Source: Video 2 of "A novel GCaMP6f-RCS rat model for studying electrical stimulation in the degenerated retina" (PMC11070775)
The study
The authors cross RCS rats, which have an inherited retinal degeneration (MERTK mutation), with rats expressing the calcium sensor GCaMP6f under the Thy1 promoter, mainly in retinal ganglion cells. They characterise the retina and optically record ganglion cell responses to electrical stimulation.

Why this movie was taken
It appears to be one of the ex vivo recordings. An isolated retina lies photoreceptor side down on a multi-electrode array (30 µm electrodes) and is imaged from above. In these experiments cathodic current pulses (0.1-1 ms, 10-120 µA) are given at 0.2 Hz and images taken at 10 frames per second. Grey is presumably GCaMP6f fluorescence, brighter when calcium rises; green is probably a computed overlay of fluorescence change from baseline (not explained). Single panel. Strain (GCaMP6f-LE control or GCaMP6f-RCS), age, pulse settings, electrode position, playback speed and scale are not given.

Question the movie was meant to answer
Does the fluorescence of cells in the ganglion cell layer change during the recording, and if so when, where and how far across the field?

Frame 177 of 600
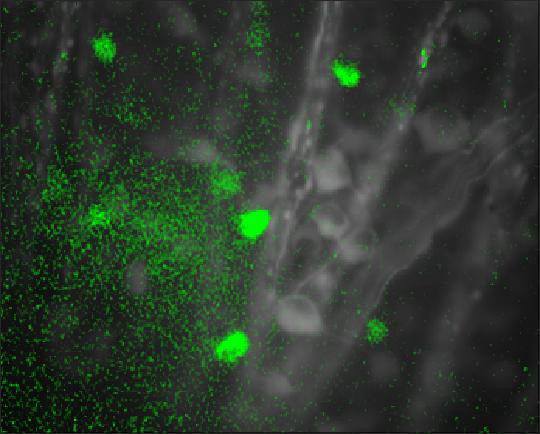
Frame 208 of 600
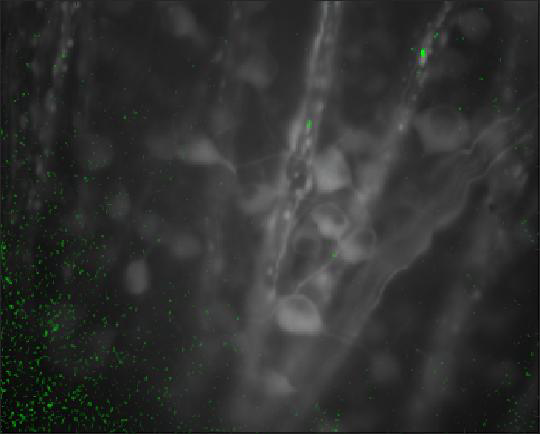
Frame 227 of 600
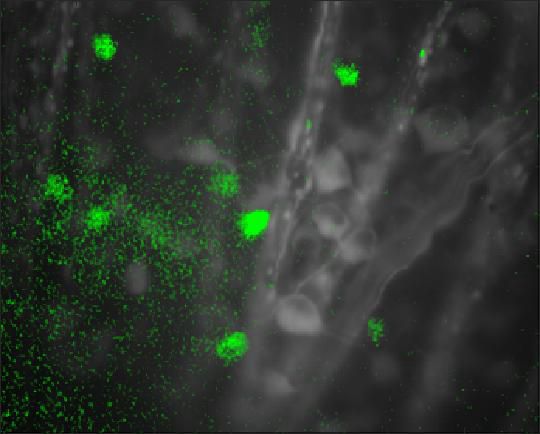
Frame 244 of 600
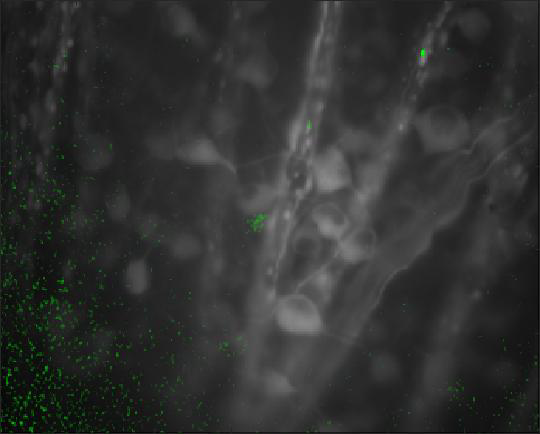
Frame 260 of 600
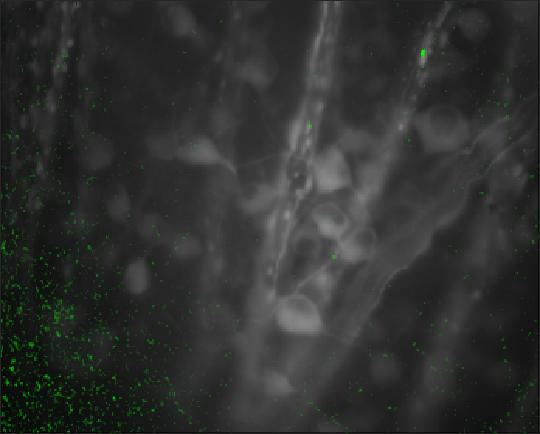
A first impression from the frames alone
Individual cells change in opposite directions across marked pulses while field extent falls or holds. Seen at the same delay (9 frames) in 177, 227 and 277: the upper-left soma becomes stronger and the left-hand somata clearer after the first pulse, while the soma low beside the central bundle goes from saturated to faint. Field extent meanwhile falls from 97 to 88 to 86%. After the step at 318, frames 328 and 378 (10 frames after the mark) show the left-hand somata stronger at the second pulse although extent is unchanged, and the low soma is strong again. Inference: cell-specific facilitation and depression, of intrinsic or synaptic origin, may be hidden inside a stable population response. Saturation, slow focus change and a drifting overlay baseline are alternatives, but a field-wide drift alone should not give opposite signs.

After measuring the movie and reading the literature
A few cells buck the fading across pulses
When one retina was shocked every 5 seconds, 10 of 15 tracked spots in the first group of three pulses responded less by the third pulse and 3 responded more, but cells did not keep these trends later in the movie.

Two tests this claim needs cannot be run: repeat noise at one fixed current, and synaptic blockers. The movie gives three pulses per presumed current in one retina. Raw fluorescence is also missing: grey is a static background and green saturates after each pulse. What remains is how long each soma's signal lasts.

On that measure, cells do diverge in the first strong group (pulses 168, 218, 268). By the third pulse 10 of 15 tracked spots respond less and 3 of 15 more, the three against a flat or falling surround. One of the three is marginal. The upper-left soma lengthens (8.0, 8.4, 9.0) and the soma low beside the bundle shortens (12.2, 9.1, 7.4); both trends hold over levels from 0.1 to 0.8. The left-hand cells do not rise steadily, and of the two compared at 328 and 378 one weakens and one strengthens.

The main event is a fall: 98% of 330 tiles drop, by a median of 14% and then 21%. Away from the first-pass cell ROIs, 6 of 200 control discs rise. Field response was therefore not stable in that group, as the reader's phrase suggested.

Measurements against this reading should be stated. After subtracting the surround, 6 of 16 spots rise steadily in the first group and only 2 fall; in the second group 9 rise and none fall. Much of this is cells falling less than the haze, and the second group's last pulse is contaminated by an unmarked event. Relative sparing of somata is thus common; absolute rise is not.

Cells do not keep their sign. Ranks in one group do not predict the next (rho 0.11, 0.22, -0.35, n=16), and 0 of 16 rise against their surround in the third group. In two other movies the fall dominates; no convincing soma rises against its surround at the third pulse.

Where the fall is mild is informative. Tissue that answered the earlier weak marks loses least (rho 0.74, 0.61), beyond shifted-map controls. Activity unlinked to marks predicts this weakly (0.20, p 0.25; 0.46, p 0.07). This favours nearness to the electrode's effective zone over recent history, though history is not excluded.

Figure 7 plots changes in both directions, in different retinas, without comment. The nearest opened paper shows desensitisation at 20 Hz but not 2 Hz. What is left is a slow-rate imaged example with a few exceptions. Mechanism is untested.

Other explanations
1. True cell-specific facilitation and depression, intrinsic or synaptic (about 18%). For: 3 of 15 risers against a falling or flat background; robust to level. Against: 0 of 16 such risers at the 2nd pulse of triplet 2 and 0 of 16 at the 2nd or 3rd pulse of triplet 3; signs not kept. Needs longer trains at one current plus blockers: neither can be run.

2. Overlay artefact: bleaching, baseline drift or saturation (about 6% for the opposite signs). For: overlay is clipped and its noise fades through the movie. Against: pre-pulse overlay in these somata is 0-0.02, the low soma recovers at 318, and upper-left rises while its surround falls.

3. Focus or lateral shift (about 6%). Cannot be tested on the grey, which is static. Overlay centroids of five somata move by about 1.3 px or less. The soma at (258,25) falls while upper-left rises, so a simple tilt does not fit.

4. Recovery from preceding spontaneous activity, a possible sub-form of 1 or of the main reading. Tested and weakened: activity unlinked to marks (frames 28-95) predicts the change only weakly at pulse 2 (rho 0.20, shift p 0.25) and borderline at pulse 3 (0.46, p 0.07; partial 0.53, p 0.046), without correction for several tests. Not excluded. My earlier cell-level link (rho 0.73, p 0.001 at pulse 2; 0.30, p 0.26 at pulse 3) pooled marked and unmarked activity.

5. Camera-pulse timing jitter: moves all cells one way, so cannot give opposite signs.

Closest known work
Nearest opened: PMC9407683 (passages). Mouse RGC patch recordings; desensitisation at 20 Hz, stable at 2 Hz. Same: response falls over repeated pulses. Differs: far faster, spikes, one cell at a time. What is left as new: a fall at one pulse per 5 s seen by imaging, with 3 of 15 spots going up in the same field, once.
PMC10604554 (opened, passages): rd1 mouse, subretinal stimulation, ganglion cell calcium; cells follow pulses below 5 Hz, with smaller transients later at 3-5 Hz. No opposite trends in the passages read.
PMC13022506 (opened, passages): RGC visual responses around electrical stimulation change heterogeneously, also with visual stimulation alone. Differs: light responses, not electrically evoked calcium.
PMC9676928 (opened, passages): one pulse per 10 s, five repeats averaged; order not analysed in the passages read.
PMC9114441 (opened, passages): uses 1 Hz to minimise desensitisation.
PMC6243018 (opened, passages): 5 s interval, 30 repeats, pooled to type cells.
PMC4931047 (Im & Fried 2016; not available): title says repetition responses depend on ganglion cell type; contents unverified, and it may already cover the general idea.

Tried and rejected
Grey as raw fluorescence: static. Peak comparison: saturated. Fixed facilitating or depressing cells: no sign consistency found (n=16). Spontaneous history sparing tissue: weakened once marked and unmarked activity are separated, so I withdrew it as the novel reading. Additive baseline drift and simple tilt as cause of opposite signs: disfavoured. Triplet 2 pulse 3 as clean evidence: event near 427. Video1 streak as a facilitating cell: not a soma. A check failed on a syntax error and gave no result.

